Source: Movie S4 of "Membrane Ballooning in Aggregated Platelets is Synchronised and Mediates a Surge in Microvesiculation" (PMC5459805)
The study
The authors let platelets from healthy human donors settle on coated glass dishes, film them live by spinning-disc confocal microscopy at 25 °C, and examine membrane ballooning (the platelet membrane swelling into a balloon) and its control.

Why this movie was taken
According to the text, it shows re-calcified platelet-rich plasma on a fibrinogen-coated surface, with platelets pre-incubated with a high concentration (2%) of annexin-V, which binds and blocks exposed phosphatidylserine; a companion movie is without annexin-V. The file's own caption gives only its number, so the condition is inferred from the text. Green is Fluo-4, a calcium dye loaded into the platelets (brighter when cytosolic calcium rises). Single panel. The first frame has no clock; the last reads 00:20:20.332. The axis marks read 2.90 µm in the first frame and 4.60 µm (X) and 2.30 µm (Y) in the last, so the magnification or view may change. Frame interval is not given; many frames are repeats.

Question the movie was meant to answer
Under this treatment, what happens over time to the platelets' shape, their contacts with each other and their calcium signal?

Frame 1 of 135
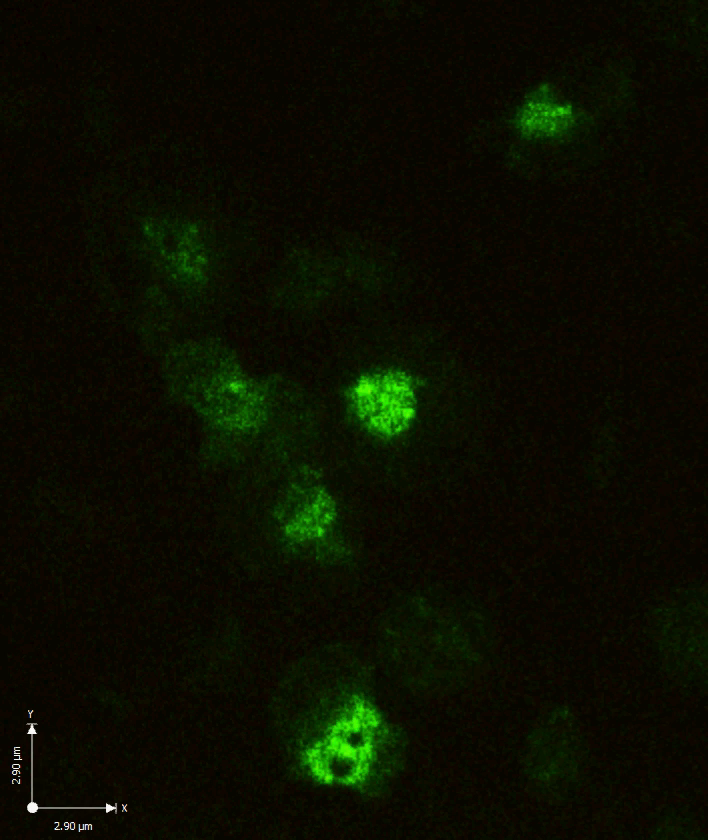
These are human platelets, anucleate cell fragments a few micrometres across, settling on fibrinogen in re-calcified plasma. Platelets normally bind fibrinogen through the integrin αIIbβ3, which signals them to spread and lets them link to one another. Re-calcification also permits thrombin generation, and thrombin raises cytosolic calcium by store release and entry. In other work, sustained high calcium makes platelets expose phosphatidylserine, which supports coagulation, and can lead to ballooning as salt and water enter and the membrane detaches from its cytoskeleton. Annexin-V, presumably present here, caps that lipid, so the experiment asks whether exposed phosphatidylserine helps drive shape change, platelet contact and calcium signalling.

At the start the platelets are mostly separate or in a loose cluster, and none is clearly ballooned. Their Fluo-4 signal is uneven: a compact, round platelet about 2.5 µm wide and one below it are bright, while several neighbours are barely visible. This suggests unequal calcium, although cell thickness and dye loading also matter in a single frame. The lower bright platelet has two dye-free holes, probably vacuoles or dilated open canalicular channels. Faint skirts around some bright bodies may be thin, spread lamellae, or overlapping neighbours.

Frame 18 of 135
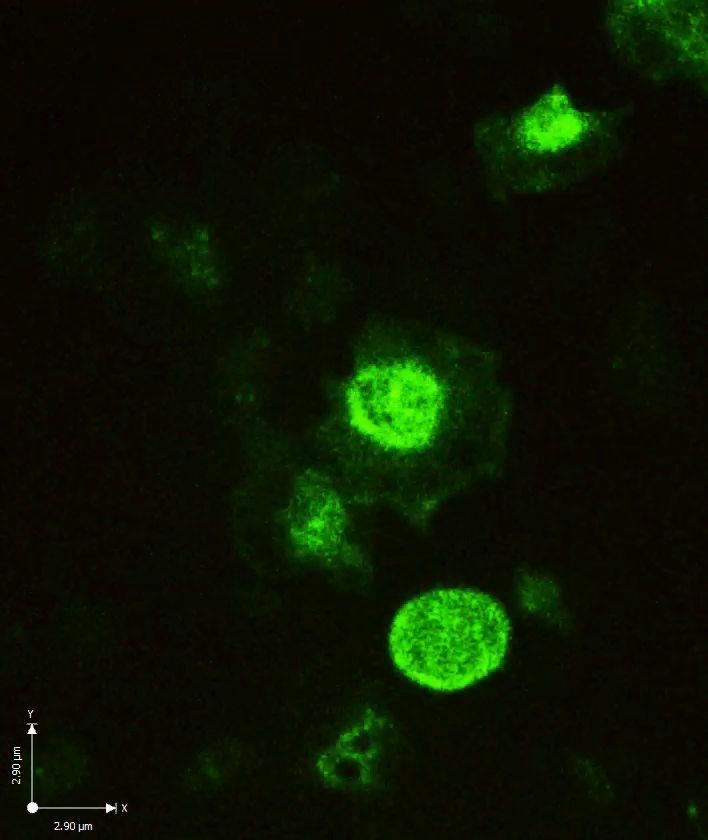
The platelets are firing separate calcium spikes, with no shared rise yet. The central platelet is bright, dims to a speckled remnant, then recovers; the two-holed platelet flares while the central one is dim and is low again now. The platelet just below the central one gives the strongest flare, its body and a curved outer margin lighting together before fading. Repeated reversals in the same cells make calcium the main cause of the unequal Fluo-4 signal, rather than thickness or dye loading. In other work, irregular calcium spikes accompany platelet spreading on fibrinogen (PMC3445795). They usually reflect IP3-driven store release followed by pumping back, probably triggered here by αIIbβ3, thrombin or released ADP.

High calcium also lets the dye reveal thin lamellae: the central and upper-right platelets now show broad, angular skirts, and the upper-left one earlier showed a round margin about 6 µm across, supporting spreading. The smooth, round platelet below centre, about 4 µm wide, has brightened strongly, but its faint outline was already nearly that wide, so this is not clear ballooning. The two holes persist, as stable vacuoles or channels would. The platelets have not drawn into a tighter aggregate.

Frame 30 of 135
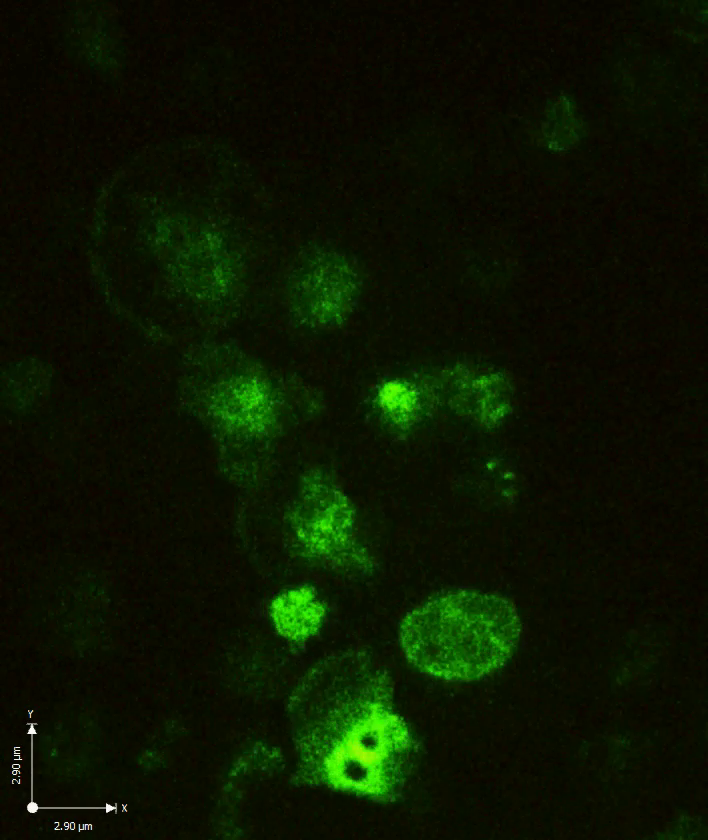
The platelets are still spiking individually, with more lit at once but no lasting shared rise. The smooth, round platelet nearly vanishes, flares with the central platelet and several others, then partly fades; by now the upper-right and central platelets are low, while the two-holed one is high. Repeated store release and pump-back explain these reversals. Brief overlap could mean a shared trigger such as ADP or thrombin, or just chance.

Each rise refills lamellae with signal. The smooth platelet's strongest flare reveals a faint, patchy skirt reaching well beyond its body, so that body is probably the thick centre of a spread cell. The two-holed platelet shows a broad skirt, and the upper-left platelet keeps its thin, round margin about 6 µm across. These are probably spread lamellae; one plane cannot exclude a balloon, but the upper-left margin is not enlarging. The smooth body stays about 4 µm wide, so its flares do not inflate it.

A small bright platelet, first irregular, is now compact above the two-holed one, probably a new arrival. Small bright bodies over the dimmed central platelet may be others. Neighbours keep their spacing, with no tightening into an aggregate.

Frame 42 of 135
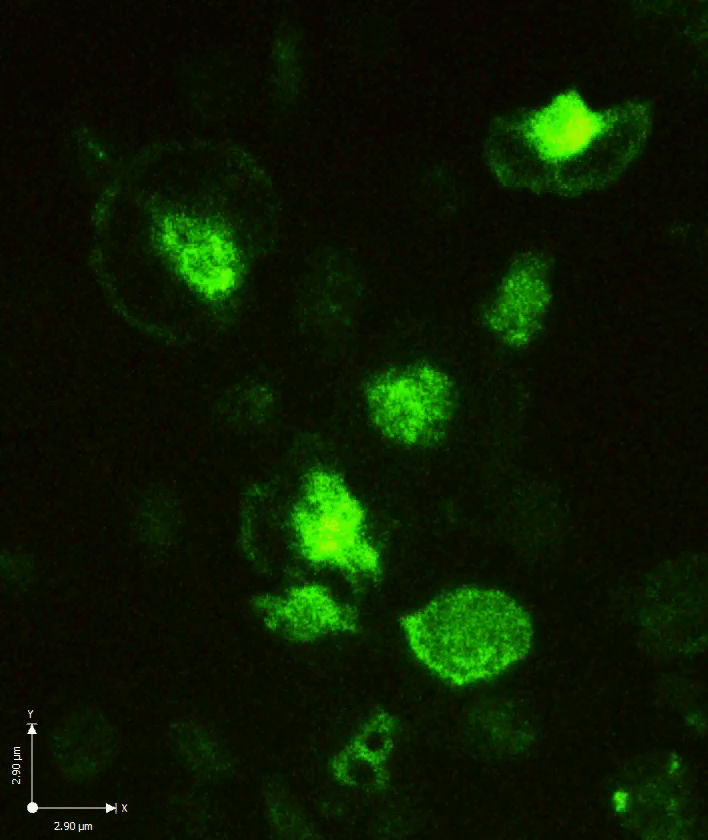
The clearest shape change is in the small platelet that recently settled above the two-holed one. After a moment when it is barely visible, it is back, and then roughly doubles its width, from about 2 to nearly 4 µm, with angular projections on either side. This looks like early spreading on fibrinogen, probably driven by actin assembly downstream of αIIbβ3. The body is wider while its Fluo-4 signal is lower than before, so it is not just the dye lighting up.

Calcium remains spiky and unshared. The smooth, round platelet fades, flares, fades and flares again, and now has a pointed corner, perhaps an adhesion or a short protrusion. It widens only slightly, so ballooning is not evident. The upper platelet, just right of the upper-left one, briefly fills and shows a broad, curved margin that meets its neighbour's, then goes low. The upper-right platelet's flare exposes a one-sided lamella that then keeps its extent, as does the thin 6 µm margin at upper left.

The small bodies over the central platelet are gone, so they were probably visitors. The newly spread platelet now nearly meets its upper neighbour, but the group has not contracted together.

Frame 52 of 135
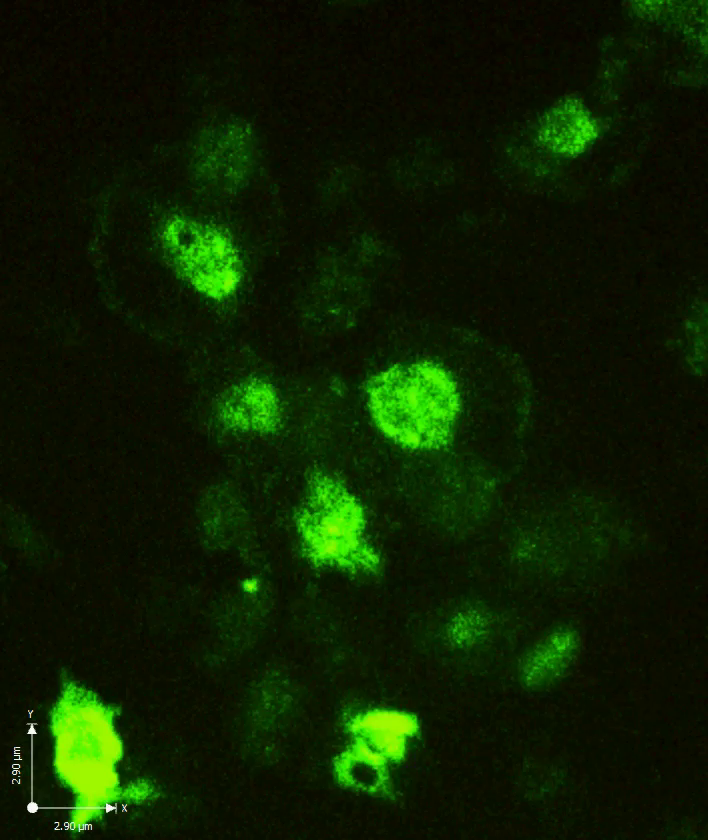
The platelets still fire calcium separately, but two near the centre now change or disappear. The smooth, round platelet fades, flares twice without its pointed corner and stays about 4.3 to 4.6 µm wide. Its broad signal then drops, leaving a dim, compact body about 2 µm across at its former centre. That could be a deep calcium low, retraction, or detachment exposing another platelet; inflation is not seen. The small neighbour shrinks back to about 2 µm, then is no longer visible, so its spreading was not stable, unless its thin edges simply dimmed.

A very bright, angular platelet with processes appears in the lower-left corner and stays bright, a candidate for a more sustained calcium rise. A bright cap also covers the upper hole of the two-holed platelet, probably a touching neighbour, while the lower hole remains. A very bright body briefly lies over the central platelet, probably a passing cell; the central platelet then stays raised and lights a thin, one-sided lamella. The upper-left platelet now shows a clear dye-free hole, only hinted at before, so a vacuole or channel there may have widened. The group still does not tighten.

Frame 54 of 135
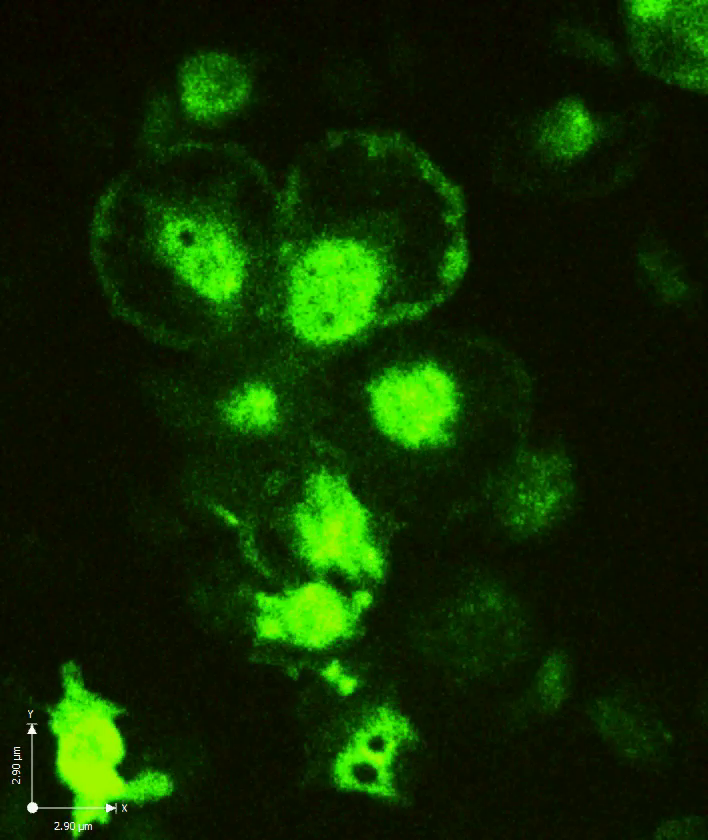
More of the cluster is now bright with calcium than at any earlier moment, though it is not uniform: the smooth platelet stays low. The upper platelet goes from barely visible to brightly filled, and its patchy rim lights up about 6 µm across, meeting the similar rim of its upper-left neighbour. The same rim showed in its earlier flare, so the dye is probably revealing an already spread lamella with a thicker edge; a fluid-filled balloon cut in section would look similar. The two margins meet while the cell bodies stay apart.

Below the central group, a bright, knobbed platelet appears where the small neighbour had faded, so either it has regained calcium or another has settled there. The lower-left platelet remains bright and extends a longer side process, which strengthens the case for sustained calcium. The smooth platelet's broad outline is faintly back, favouring a calcium low over detachment. The bright cap has left the two-holed platelet, so that contact was brief.

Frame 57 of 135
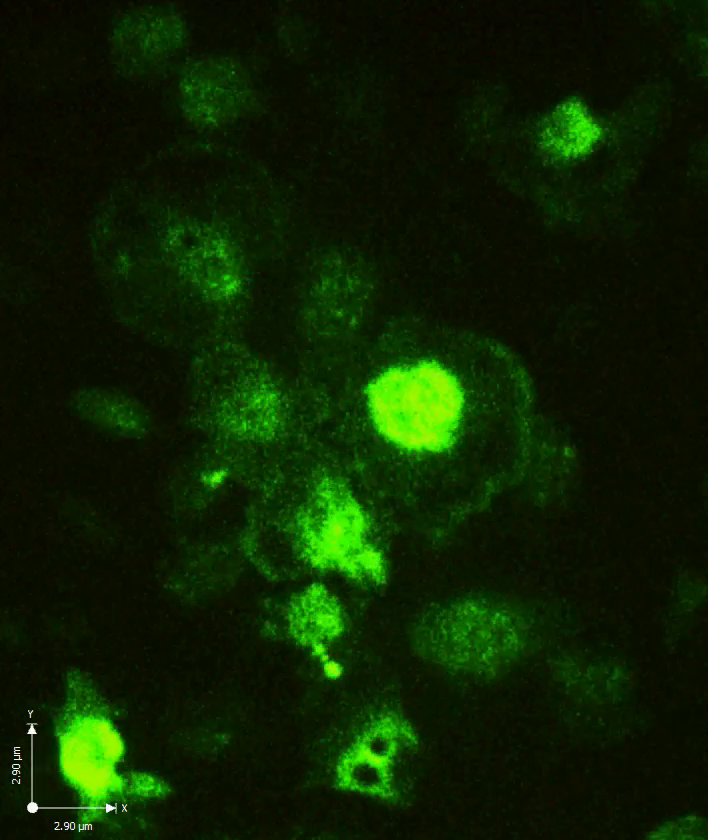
The coincidence of high cells was brief and has broken up into separate signals. The upper platelet collapses from brightly filled to a dim, speckled body and its broad rim vanishes, while its upper-left neighbour fades with only a ghost of a rim. The central platelet goes the other way: its body stays among the brightest in view, and its one-sided margin, faint before, now shows as an arc. Margins that come and go with each cell's own calcium favour standing lamellae over newly inflated balloons, and store release with rapid pump-back would explain the reversals.

The smooth platelet again fills its roughly 4 µm outline, supporting a calcium low rather than detachment. The knobbed platelet narrows from nearly 4 to about 2 µm, leaving a beaded strand toward the two-holed platelet; this may be retraction along a thin tether, or its thin knobs dimming. The lower-left platelet's body stays bright while its processes dim, so its sustained rise now looks less uniform. Cell bodies keep their spacing.

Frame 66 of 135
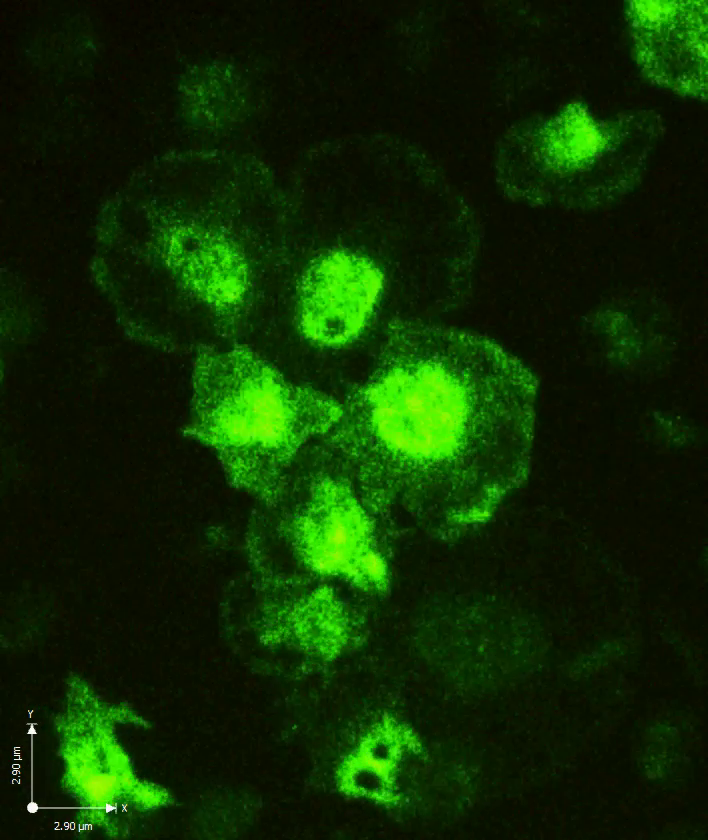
The platelets fire calcium again in separate spikes, several now high together, and the refilled dye shows how far they have already spread. The upper platelet runs low, high, low, high, and each rise regains the same roughly 6.5 µm margin and the same small dye-free hole. A standing lamella, with a vacuole or channel in the body, explains this better than repeated inflation.

The smooth platelet's skirt is now clear: while its body stays about 4.6 to 5 µm long, flares reveal a faint margin about 8 to 9 µm across, as the thick centre of a well-spread cell would show. The knobbed platelet's broad outline also keeps returning, favouring dye dimming over retraction; its beaded strand disappears.

The central platelet and the one just below it stay raised throughout rather than falling back between flares, which suggests longer release or added calcium entry. The lower-left platelet gains a second hooked process that persists, probably actin-driven; its body dims only slightly, so its calcium is still high. Neighbouring skirts meet edge to edge, but the bodies neither balloon visibly nor draw together.

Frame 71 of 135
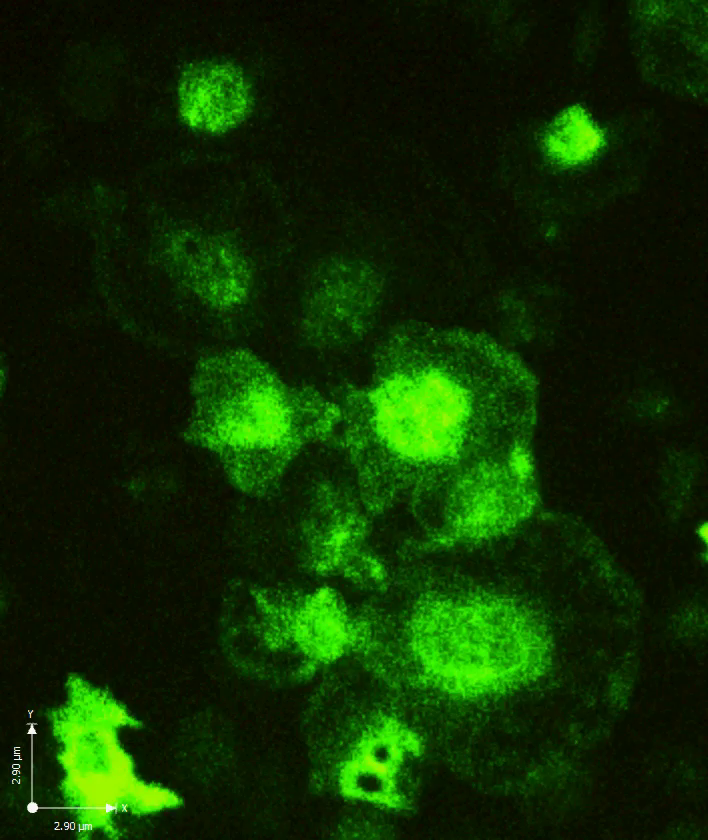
The platelets keep firing calcium out of step, and activity shifts from the top of the cluster to its lower part. The upper platelet fades stepwise and its broad margin vanishes, while the smooth platelet goes from very dim to brightly filled. That flare clearly reveals its skirt, roughly 8 to 9 µm across, around a body about 5 µm long, which supports a well-spread cell rather than an inflating one. The knobbed platelet nearly disappears while the neighbour between it and the central platelet stays bright; then the knobbed one recovers its rim as that neighbour dims. Touching cells thus reverse separately, as local release and pump-back would produce.

The central platelet's body stays high throughout. A rounded body about 3 µm wide, with a bright spot, now stands out over its lower lamella. A dim body had shown near the same place before, so a neighbour gaining calcium is more likely than a new arrival; a local swelling of the lamella cannot be excluded yet.

The lower-left platelet stays bright. The cell bodies have not drawn together.

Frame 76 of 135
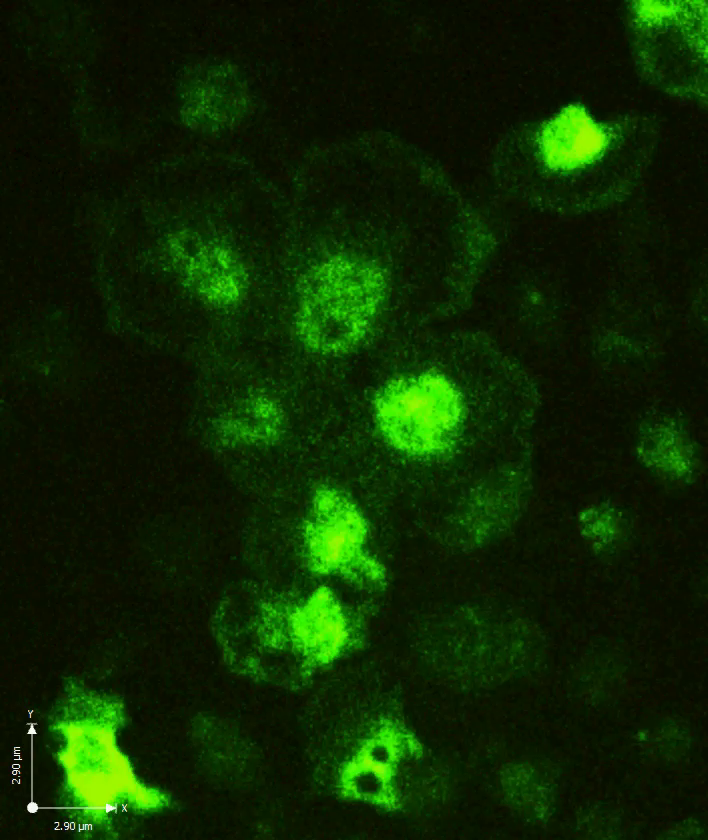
The platelets keep firing calcium independently, and the smooth platelet's flare separates body from skirt. Its wide skirt showed while the body was only moderately sharp, yet as the body reaches its peak, sharp-edged and with its pointed corner back, the skirt is gone. Its neighbours keep their skirts in that same view, so a focus shift across the whole field is unlikely; calcium confined to the thick body, a local tilt, or a skirt belonging to another platelet beneath it could explain this. The body then dims deeply. It stays about 4.9 µm long through the flare, so calcium rises without visible inflation.

The upper platelet recovers its roughly 6.5 to 7 µm margin and its small hole, again fitting a standing lamella, while the platelet beside the central one fades. The lower-left platelet briefly loses its processes as its signal drops, then regains two in similar places; calcium-dependent dye dimming is likelier than retraction and regrowth.

The rounded body over the central platelet's lamella fades in place while the central body stays high. It does not enlarge, favouring a separate platelet over local swelling. Bodies still keep their spacing.

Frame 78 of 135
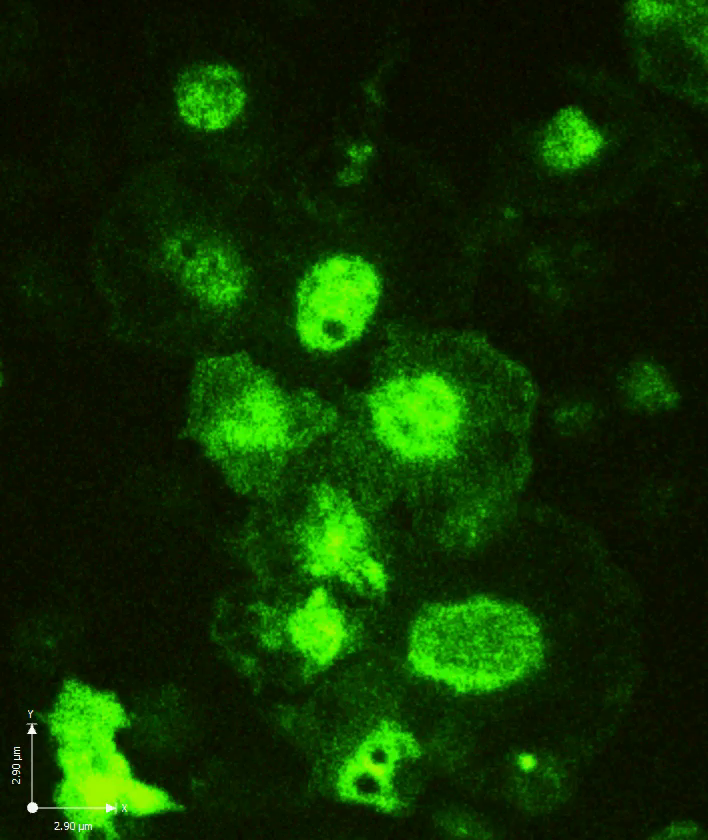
The platelets again switch calcium individually: the smooth platelet, the one left of the central platelet and a round one at the top flare, while the upper-right platelet dims and loses its visible skirt. The platelet left of centre refills an angular lamella about 5 µm across, with a lobe reaching toward the central platelet, whose own lamella also brightens.

The smooth platelet fills its roughly 4.9 µm outline as a faint, wider skirt returns around it, as it has in several earlier flares; that repeated pairing favours its own lamella over another cell beneath it. Its edge outshines its middle, as a thicker rim or a fluid-filled swelling might, but the outline has not grown.

The upper platelet does the reverse: its body brightens sharply around the persistent hole as its broad margin nearly vanishes. Calcium therefore does not fix lamella visibility on its own; body-restricted calcium, margin withdrawal, a local focus change or an overlapping cell could explain it. Bodies still keep their spacing.

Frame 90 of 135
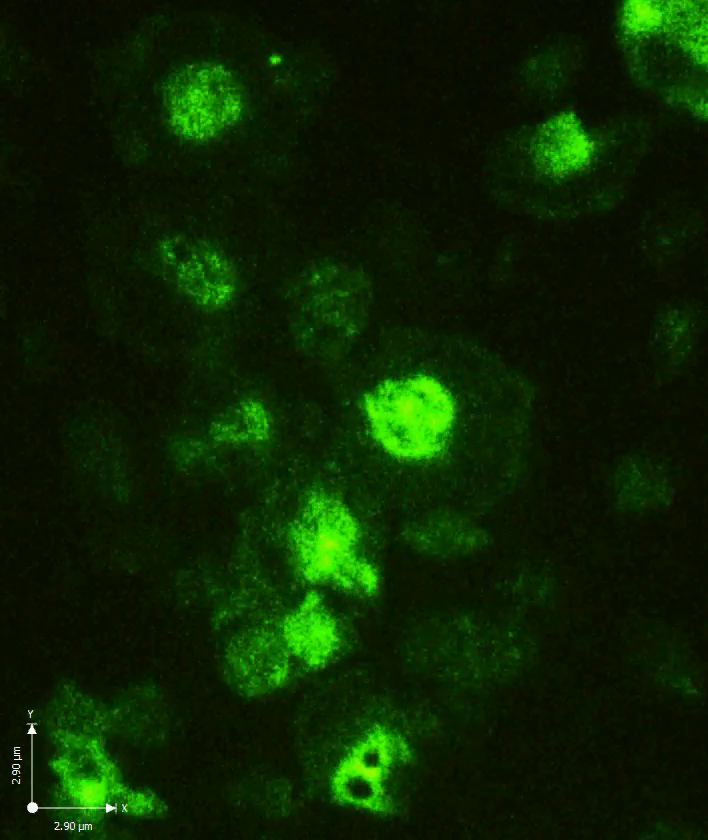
The platelets keep cycling calcium independently, and the upper platelet's margin argues against withdrawal. The cell dims, then refills both the body, with its hole, and the same broad margin, before fading again, so the lamella was still there. The central platelet now shows a body-dominated state: its body stays bright and becomes sharper as its lamella fades to a faint trace. Calcium or dye confined to the thick body could explain this, as could a slightly higher focal plane, although some neighbours' skirts stay visible.

The smooth platelet first flares with its wide skirt, dims to a smaller visible core, flares back to about 5.2 µm with its pointed corner, then nearly vanishes. The slightly longer body is not sustained inflation. The lower-left platelet, bright for most of the interval, drops to a patchy body, so its high calcium is interrupted.

Beside the knobbed platelet, a rounded body about 2.5 µm wide now fills the place of a thin rim. It may be a newly settled platelet or a small swelling; whether it persists will help decide. Bodies have not drawn together.

